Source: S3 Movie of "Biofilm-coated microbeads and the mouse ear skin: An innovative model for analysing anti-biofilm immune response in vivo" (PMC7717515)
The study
The authors grow Staphylococcus aureus biofilm on 4.3 µm silica microbeads, as a miniature stand-in for an infected medical device, inject them into the ear skin of living, anaesthetised mice, and film innate immune cells by intravital confocal microscopy. Other mice receive microbeads alone in PBS, or uncoated microbeads mixed with planktonic bacteria.

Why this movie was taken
It is the biofilm-coated microbead case, at an early time after injection. The mouse is LysM-EGFP: phagocytic cells (neutrophils and monocytes/macrophages) are green. The bacteria (strain SH1000) express mCherry, shown in magenta; hairs are autofluorescent and also appear magenta. Single panel; each frame is a maximum projection of a confocal z-stack, about 52 s apart. The printed clock (hours:minutes after injection) runs from 04:15 to 04:38, although the caption gives 4.44 as the end. Scale bar 100 µm.

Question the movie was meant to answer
Where are the green cells relative to the bacteria, how do they move, and does their number, distribution or contact with the bacteria change during the recording?

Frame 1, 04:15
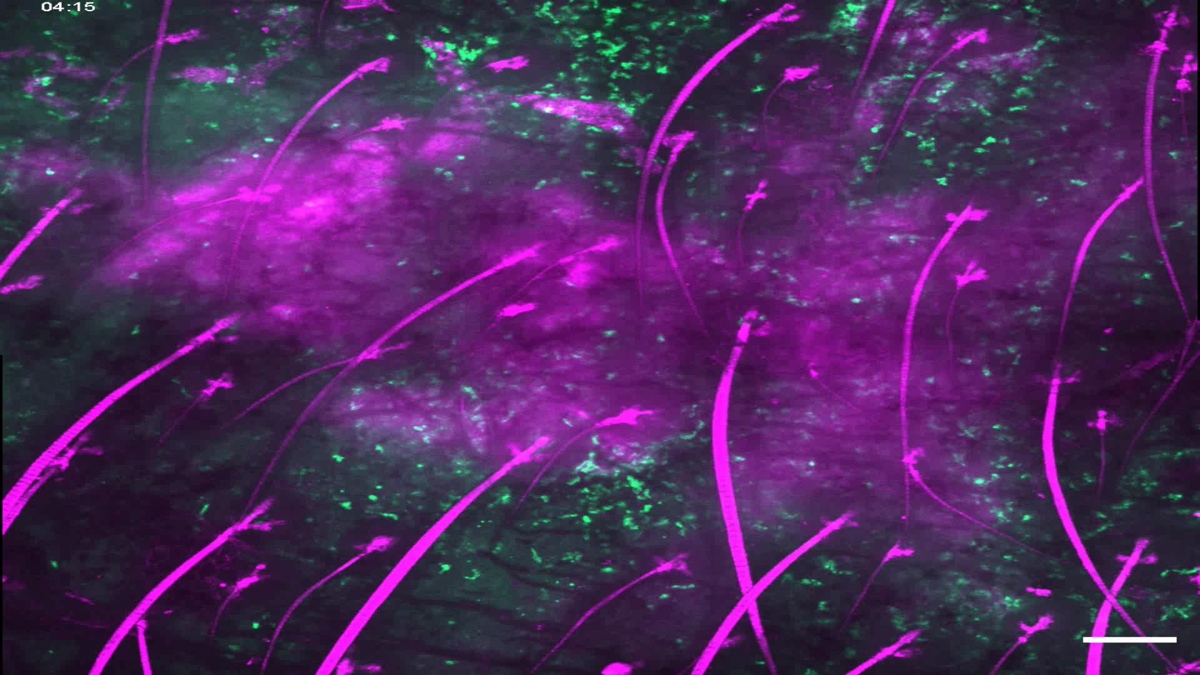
The system is living mouse ear dermis a few hours after S. aureus biofilm on silica beads was injected into it. In infected skin generally, resident cells sense bacterial products and release chemokines, complement fragments and lipid attractants. Neutrophils leave the venules and crawl up these gradients to engulf bacteria, with monocytes usually following later. Biofilm complicates this, because bacteria held together in matrix and anchored to a bead are harder to engulf than single cells. The movie tests whether phagocytes reach the biofilm, and whether they then move through it, stay with it or reduce it.

By 04:15 recruitment is already well under way. Many compact LysM-EGFP cells, probably mostly neutrophils at this stage, crowd the tissue bordering the hazy mCherry deposits, especially along the upper margin and below the central deposit. The crowds are several times denser than the scatter over the brightest bacterial mass; the broader haze is intermediate, dotted with mostly dimmer cells, and some overlap its lower fringe and the small elongated patch near the upper margin. The phagocytes therefore seem to surround the densest biofilm more than fill it, as reported when biofilm alone was injected in the same ear model (PMC8435793). They may be held at its edge or still arriving, though strong mCherry or depth could hide EGFP cells inside. Because this is a projection, overlap does not prove contact. The sharp curved shafts are hairs, not bacteria.

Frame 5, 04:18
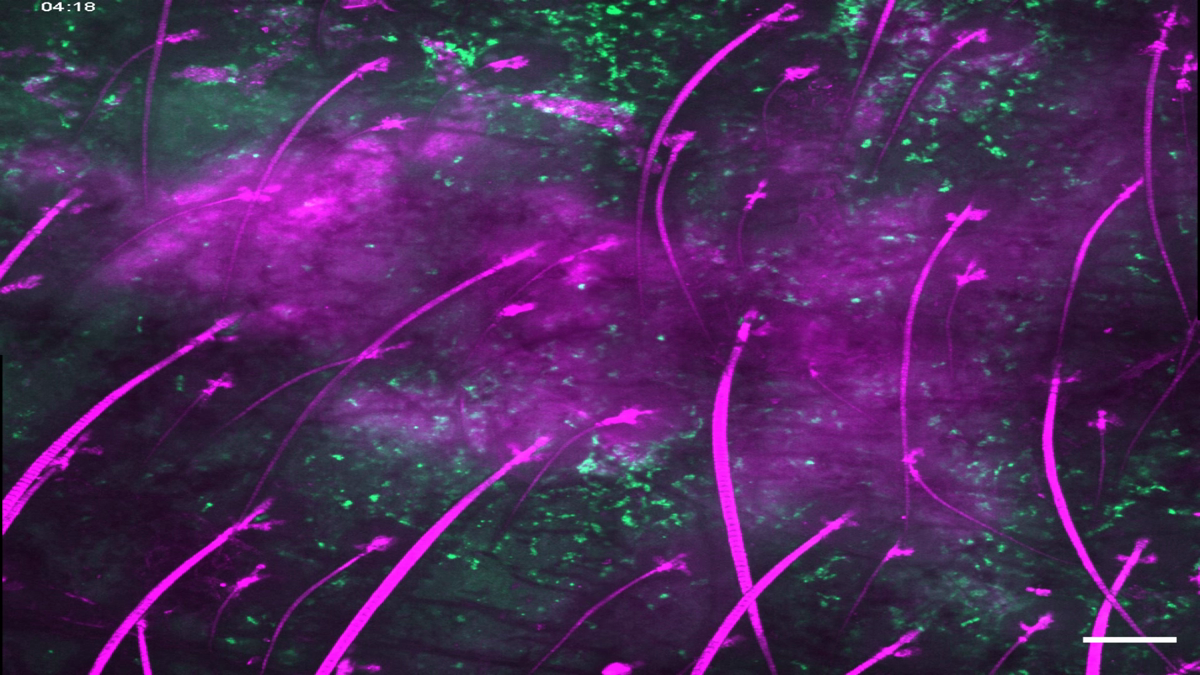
The phagocytes keep crawling and changing shape locally, but three minutes of this movement neither carries the crowd into the biofilm nor disperses it. Among the EGFP cells below the central deposit, some shift by about a cell length or change outline while others hold position. The dense groups along the upper margin and under the deposit stay where they were. This mixture suggests local searching or retention rather than a directed wave, although short paths cannot rule out weak chemotaxis.

One small event stands out within the sparsely occupied central deposit. A dim EGFP shape already lies along the lower edge of a compact mCherry patch from 04:15, and at about 04:17 a much brighter spot joins it there and is still present at 04:18. It is probably a phagocyte that crawled up from another depth and paused beside the bacteria, where another cell or part of the same one already sat. Engulfment is possible, but the projection cannot show it. The mCherry deposits keep their shape and extent, so there is no visible clearance yet.

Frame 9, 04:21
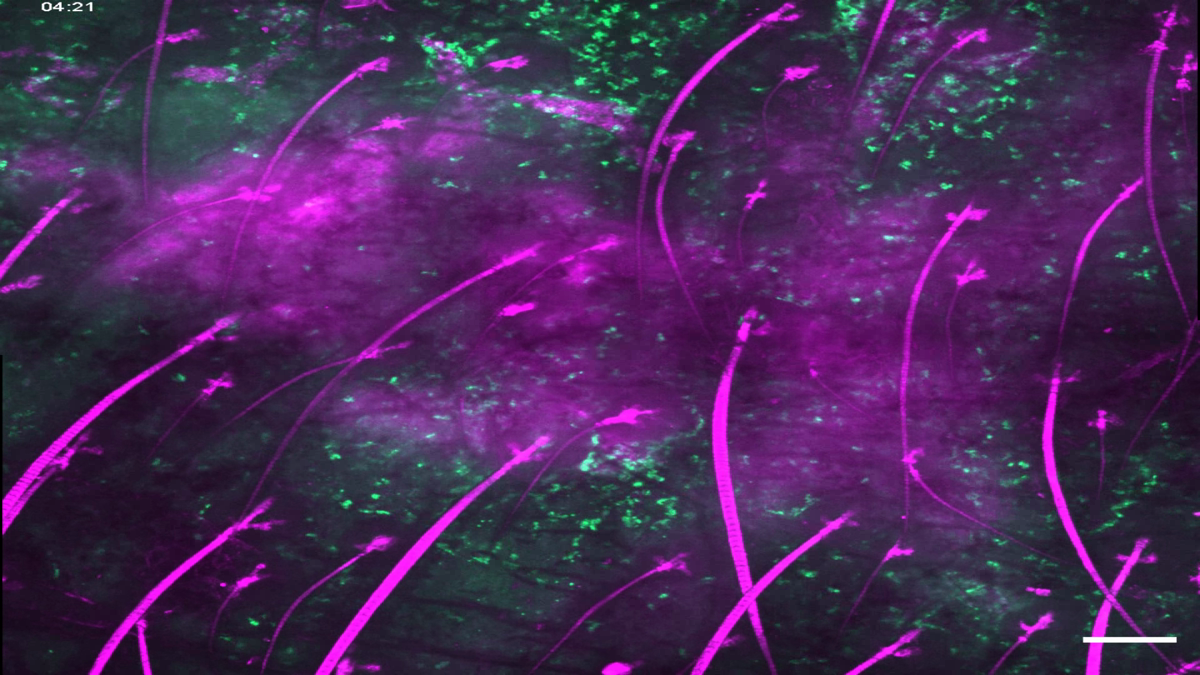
The phagocyte at the compact mCherry patch stays with the bacteria while its signal weakens. Its EGFP spot is bright and rounded through about 04:20, then fades to well under half that brightness by 04:21 and stretches along the patch's lower edge without leaving it. The cell is probably flattening against the patch, or shifting partly out of the imaged depth or behind denser bacterial material. A shape that keeps its place and outline gives no sign of lysis, although S. aureus toxins can kill neutrophils. The patch is not visibly reduced, and no cluster of followers forms around the cell.

Elsewhere, EGFP cells in the crowd below the central deposit continue to shift and change outline within their neighbourhood, and those around the elongated patch near the upper margin remain beside it. With individual cells mobile but the dense groups still at the border and few cells over the brightest bacterial mass, local searching or retention remains more likely than a rapid collective advance into the biofilm.

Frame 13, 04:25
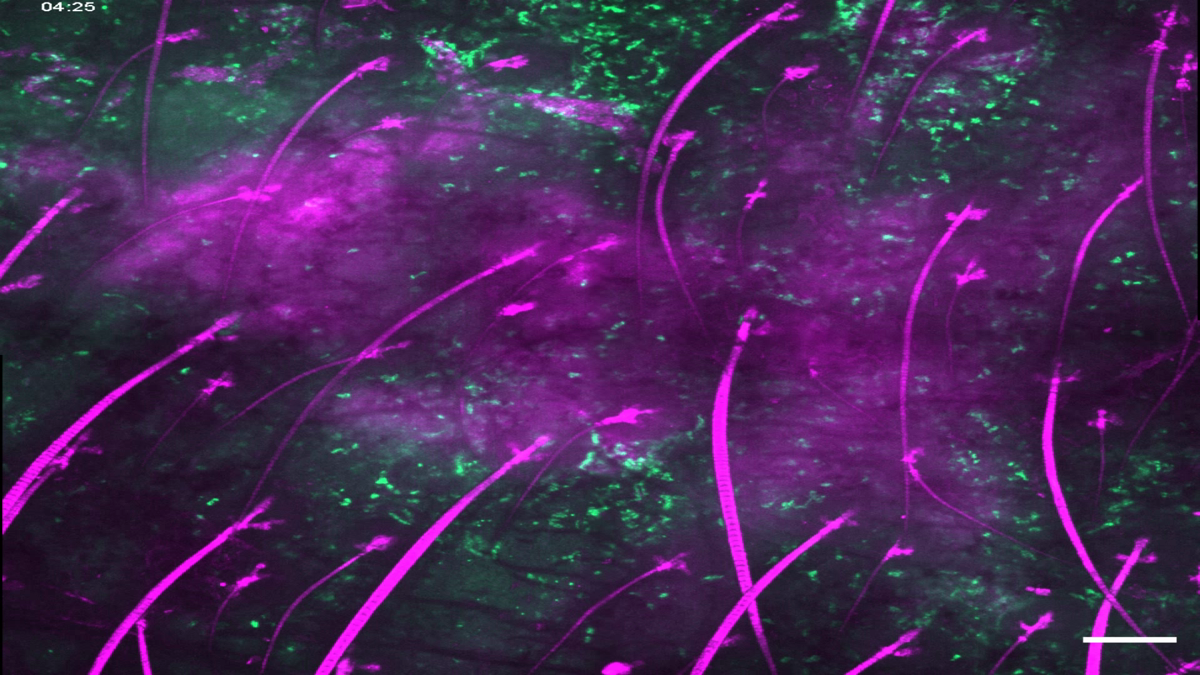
The phagocyte at the compact mCherry patch keeps its post without starting a larger assault. Its EGFP signal brightens again at 04:22–04:23, lies elongated along the patch's lower edge, and by 04:25 has rounded up and is still bright. Because it never leaves the edge, one cell turning or shifting in depth is the simplest explanation, and adhesion or attempted engulfment could keep it there. The patch keeps its extent, and no cluster forms around it.

Some phagocytes also reach the brightest bacterial mass. A single EGFP spot shows about 20–30 µm inside its upper border at 04:22, and others appear at or just inside that border at 04:23 and 04:25. These are too far apart in successive frames to say whether one cell is shuttling or several are probing the edge.

Two other isolated EGFP cells over the central haze shift by no more than about a cell length, whereas cells in the crowd below change outline and rearrange more freely. A cluster overlapping mCherry at the deposit's lower fringe stays in place, as if retained there, perhaps by adhesion or contact with bacteria. The crowd as a whole remains at the border, with no net advance large enough to see and no visible clearance.

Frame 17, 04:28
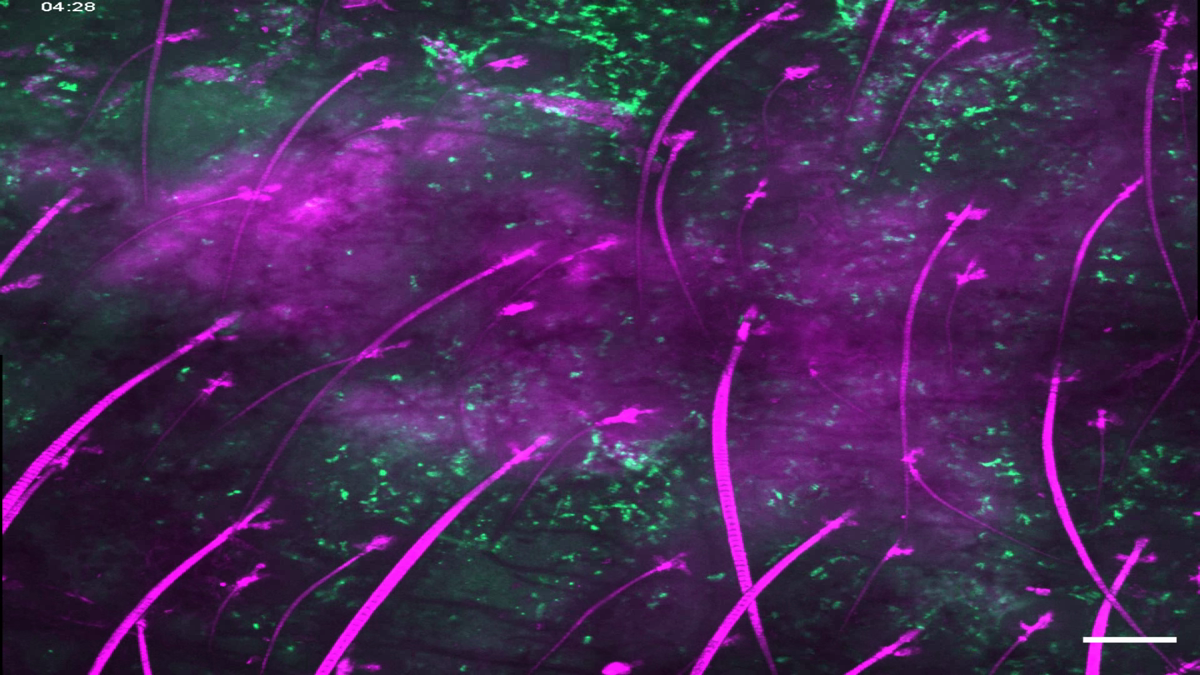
Single phagocytes can crawl freely through the bacterial haze, so confinement at the border is not simply an inability to move there. One EGFP cell above the compact mCherry patch travels steadily for about 50–60 µm, several cell lengths, in roughly three and a half minutes, stretching along its path by about 04:27. That speed, near 17 µm per minute, suits a neutrophil in tissue. It heads toward the side with the brightest bacterial mass but remains well short of it, and one track cannot establish chemotaxis. Two other isolated cells nearby barely move.

The phagocyte at the compact patch dims sharply at about 04:27 and stretches some 10 µm along and away from the edge, but a faint elongated shape is still there at 04:28, so it has loosened its hold or changed depth rather than vanished. At the upper border of the brightest mass, a bright EGFP cell sits through 04:27, then dims and shifts slightly inward by 04:28.

In the crowd below, a bright branched EGFP shape forms at about 04:26 and breaks into smaller parts by 04:28, probably neighbouring phagocytes briefly touching or overlapping in depth. EGFP cells also pack more densely against one end of the elongated patch near the upper margin. Neither grows into a large swarm, and the crowd's border stays put.

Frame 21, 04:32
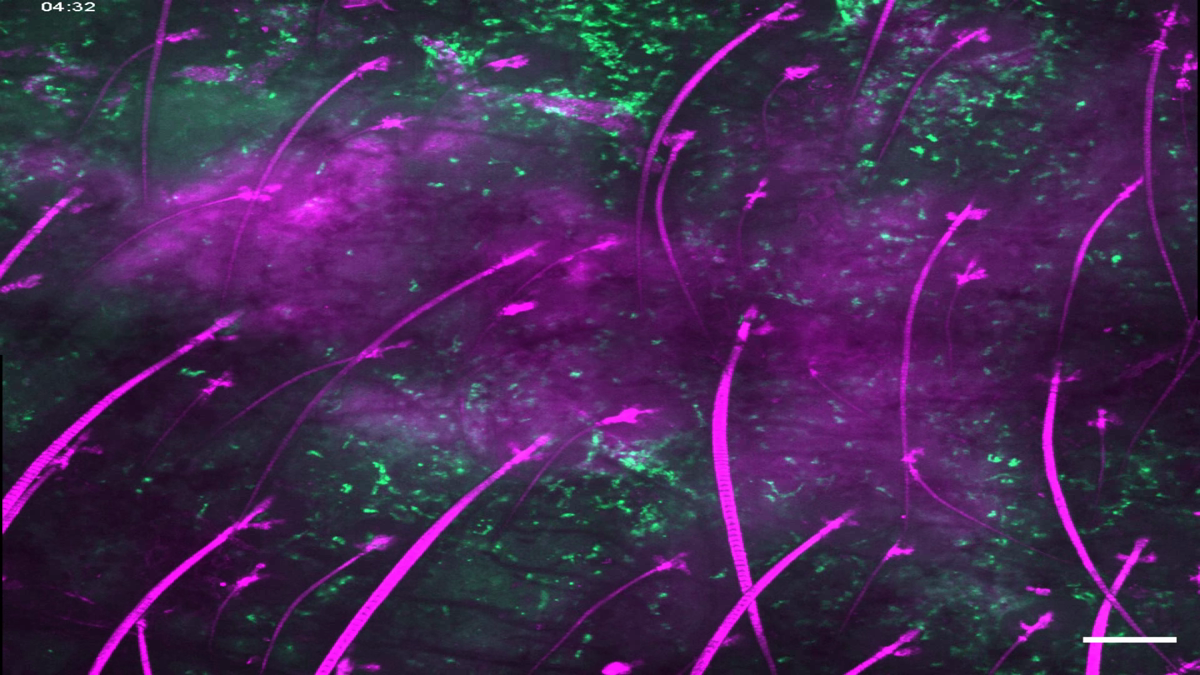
A phagocyte now crawls into the brightest bacterial mass. Starting just inside its upper border at 04:29, an EGFP cell can be followed in each frame as it elongates and moves about 25 µm farther in by 04:32, at roughly 9 µm per minute. The densest-looking biofilm is therefore not closed to every cell, at least in projection; whether the cell moves within the matrix or above it cannot be told.

The cell that had been crossing the haze also keeps moving. It dims but can still be traced for about another 40 µm, and its path bends away from the brightest mass, so it was not homing on it. Several other isolated phagocytes stay almost fixed, suggesting adhesion, bacterial contact or poor motility.

In the crowd below the central deposit, separate EGFP cells draw together on the side away from the fringe cluster, look merged by about 04:30, and form a bright, branching group at 04:32. In other tissues, neutrophils can relay recruitment with LTB4 (PMC7372224), but chance crowding or overlap in depth is equally possible, and the wider crowd is not drawn in.

The mixed EGFP–mCherry cluster at the lower fringe persists but is being remodelled: its end nearer the brightest mass has faded by about a third since 04:15, while its other end has brightened by about 40%. The deposits show no visible clearance.

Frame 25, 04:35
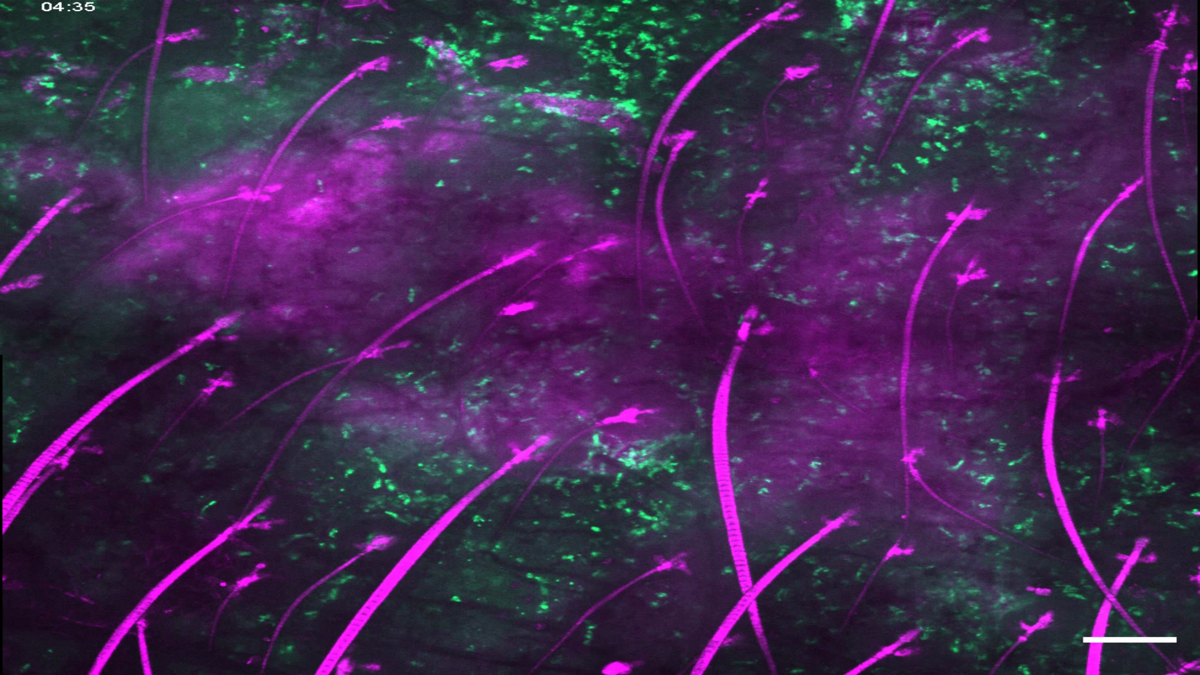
The phagocyte that entered the brightest bacterial mass slows almost to a stop there. Its EGFP body is compact and bright at 04:33–04:34, only a few micrometres farther in, then dims by 04:35 but is still visible in the same place. Slowing on reaching dense bacteria would fit adhesion, attempted engulfment or biofilm restraint; in the same ear model, biofilm has been reported to slow phagocytes (PMC6990489). The projection cannot choose among these, and no other cell visibly follows it in during these minutes.

The small gathering in the crowd below the central deposit first lengthens into a chain, most continuous at about 04:34, and then breaks into separate EGFP cells by 04:35. A self-amplifying swarm would be expected to keep drawing cells in, so a brief meeting or overlap in depth is more likely.

Phagocytes at the edge of the crowd on the far side of the central haze change shape and briefly clump without visibly advancing as a front, while most cells in the neighbouring haze keep their place. At the elongated patch near the upper margin, an EGFP cell lies over the bacteria themselves by about 04:34, and its neighbours form a denser rim. The fringe cluster and mCherry deposits persist without visible clearance.

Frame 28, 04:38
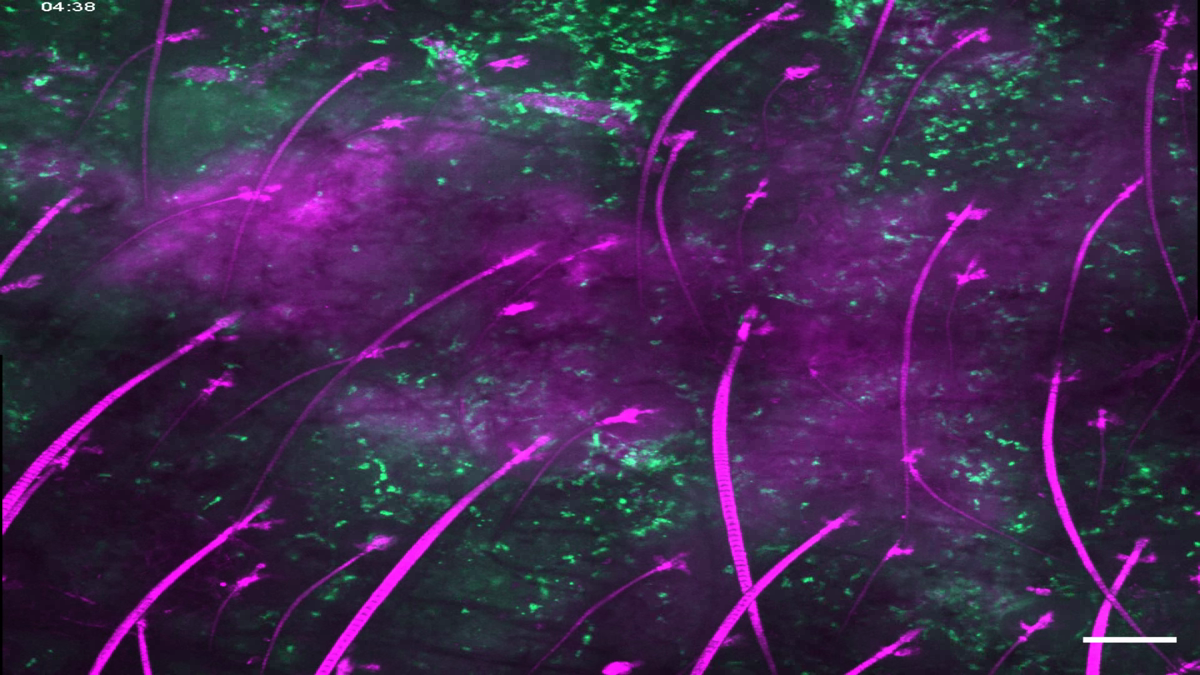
Phagocytes keep using the same few sites near the biofilm, and some have now gained ground. The cell in the brightest bacterial mass creeps a little farther, to within about 20 µm of its brightest core by 04:38, some 60 µm from the border position seen at 04:27. A new EGFP signal appears at that same border position at 04:36–04:38, as if a second phagocyte were using the same way in. At the compact mCherry patch, the faint elongated shape lingering beside it slides back to the lower edge and becomes bright by 04:38, probably the same cell returning.

In the crowd below the central deposit, EGFP cells close up again into a short chain by 04:36–04:38, so this spot probably holds or attracts a few cells, though the group still does not grow into a swarm. The EGFP–mCherry fringe cluster also persists.

Over these 23 minutes most phagocytes stay local, but the crowds on opposite sides of the biofilm both drift toward it, at about 0.6 µm per minute, or roughly one cell length in all. The bordering crowd on the far side of the central haze shows about 45% more EGFP cells at the end, and EGFP around the elongated patch also rises. The response therefore tightens slowly around the biofilm while few cells overlie its brightest part, and no clearance is established. In another skin model, the matrix sugar PNAG excluded neutrophils (PMC13556241); matrix or toxins may limit entry here, but this movie cannot test either.

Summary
In infected skin, neutrophils generally leave venules and crawl toward bacterial and host attractants, but matrix-embedded S. aureus is harder to engulf than single cells. Here, recruitment was well advanced by 04:15: LysM-EGFP phagocytes, probably mostly neutrophils, crowded the tissue bordering the mCherry biofilm, with scattered cells over the haze and few over its brightest mass. Most moved less than 5 µm in three and a half minutes, but some travelled far. One crossed more than 100 µm of haze between 04:25 and 04:33, bending away from the brightest mass. Another crawled about 60 µm from the border into that mass between 04:27 and 04:38, slowing sharply after about 04:34. A phagocyte signal stayed beside one compact bacterial patch almost throughout, bright at 04:17–04:27 except for a dip near 04:21, faint and slightly displaced until about 04:36, and bright at the edge again by 04:38. In the crowd below the central deposit, a chain formed by 04:32, was longest near 04:34, broke up by 04:35 and re-formed by 04:38, without growing into a swarm. The deposits broadly keep their outlines, though mCherry dims.

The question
The movie answers much of it. Location: phagocytes lie mainly around the biofilm, at several times the density seen over the brightest mass. Movement: mostly local, with a few long tracks and a weak inward bias; the crowds above and below the biofilm drift toward it from opposite sides at about 0.6 µm per minute, too slowly to look like a wave. Number: detected EGFP cells rise by roughly 10–15% across the field and about 45% in one bordering crowd, although arrival and change of depth cannot be separated. Contact: sustained at the compact patch and lower fringe, where the EGFP shifts from one end of the cluster to the other. EGFP overlying the elongated patch rises by nearly 20%, with a cell lying on it by 04:34. Overlap therefore increases locally, but a projection cannot prove touch or engulfment.

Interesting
1. A phagocyte enters the brightest mass from one border position, and another signal appears there at 04:36–04:38. A gap in the matrix, a tissue path or a local attractant could make this an entry point. Confidence is high for the movement in projection, low for the cause and depth. Tracking in the unprojected stacks, with matrix staining or in a matrix-deficient strain, would test it.

2. Opposite crowds drift inward while most cells barely move. Weak chemotaxis slowed by adhesion would explain this. Confidence is moderate for the drift, low for the cause. Tracking with and without chemoattractant-receptor blockade, compared with sterile beads, would test it. The diffuse EGFP beside the brightest mass stays essentially constant, and a similar haze appears around sterile beads, so it is not evidence of phagocytes being lysed by toxins.

3. mCherry falls steadily by about 20% in the brightest core and 35% in the elongated and compact patches, whereas unsaturated hairs lose about 10–15%. Bleaching or focal change probably explains much of this; bacterial loss cannot be excluded. Confidence is high for dimming, low for killing. Bead-referenced intensity, phagocyte depletion and bacterial counts would test it.

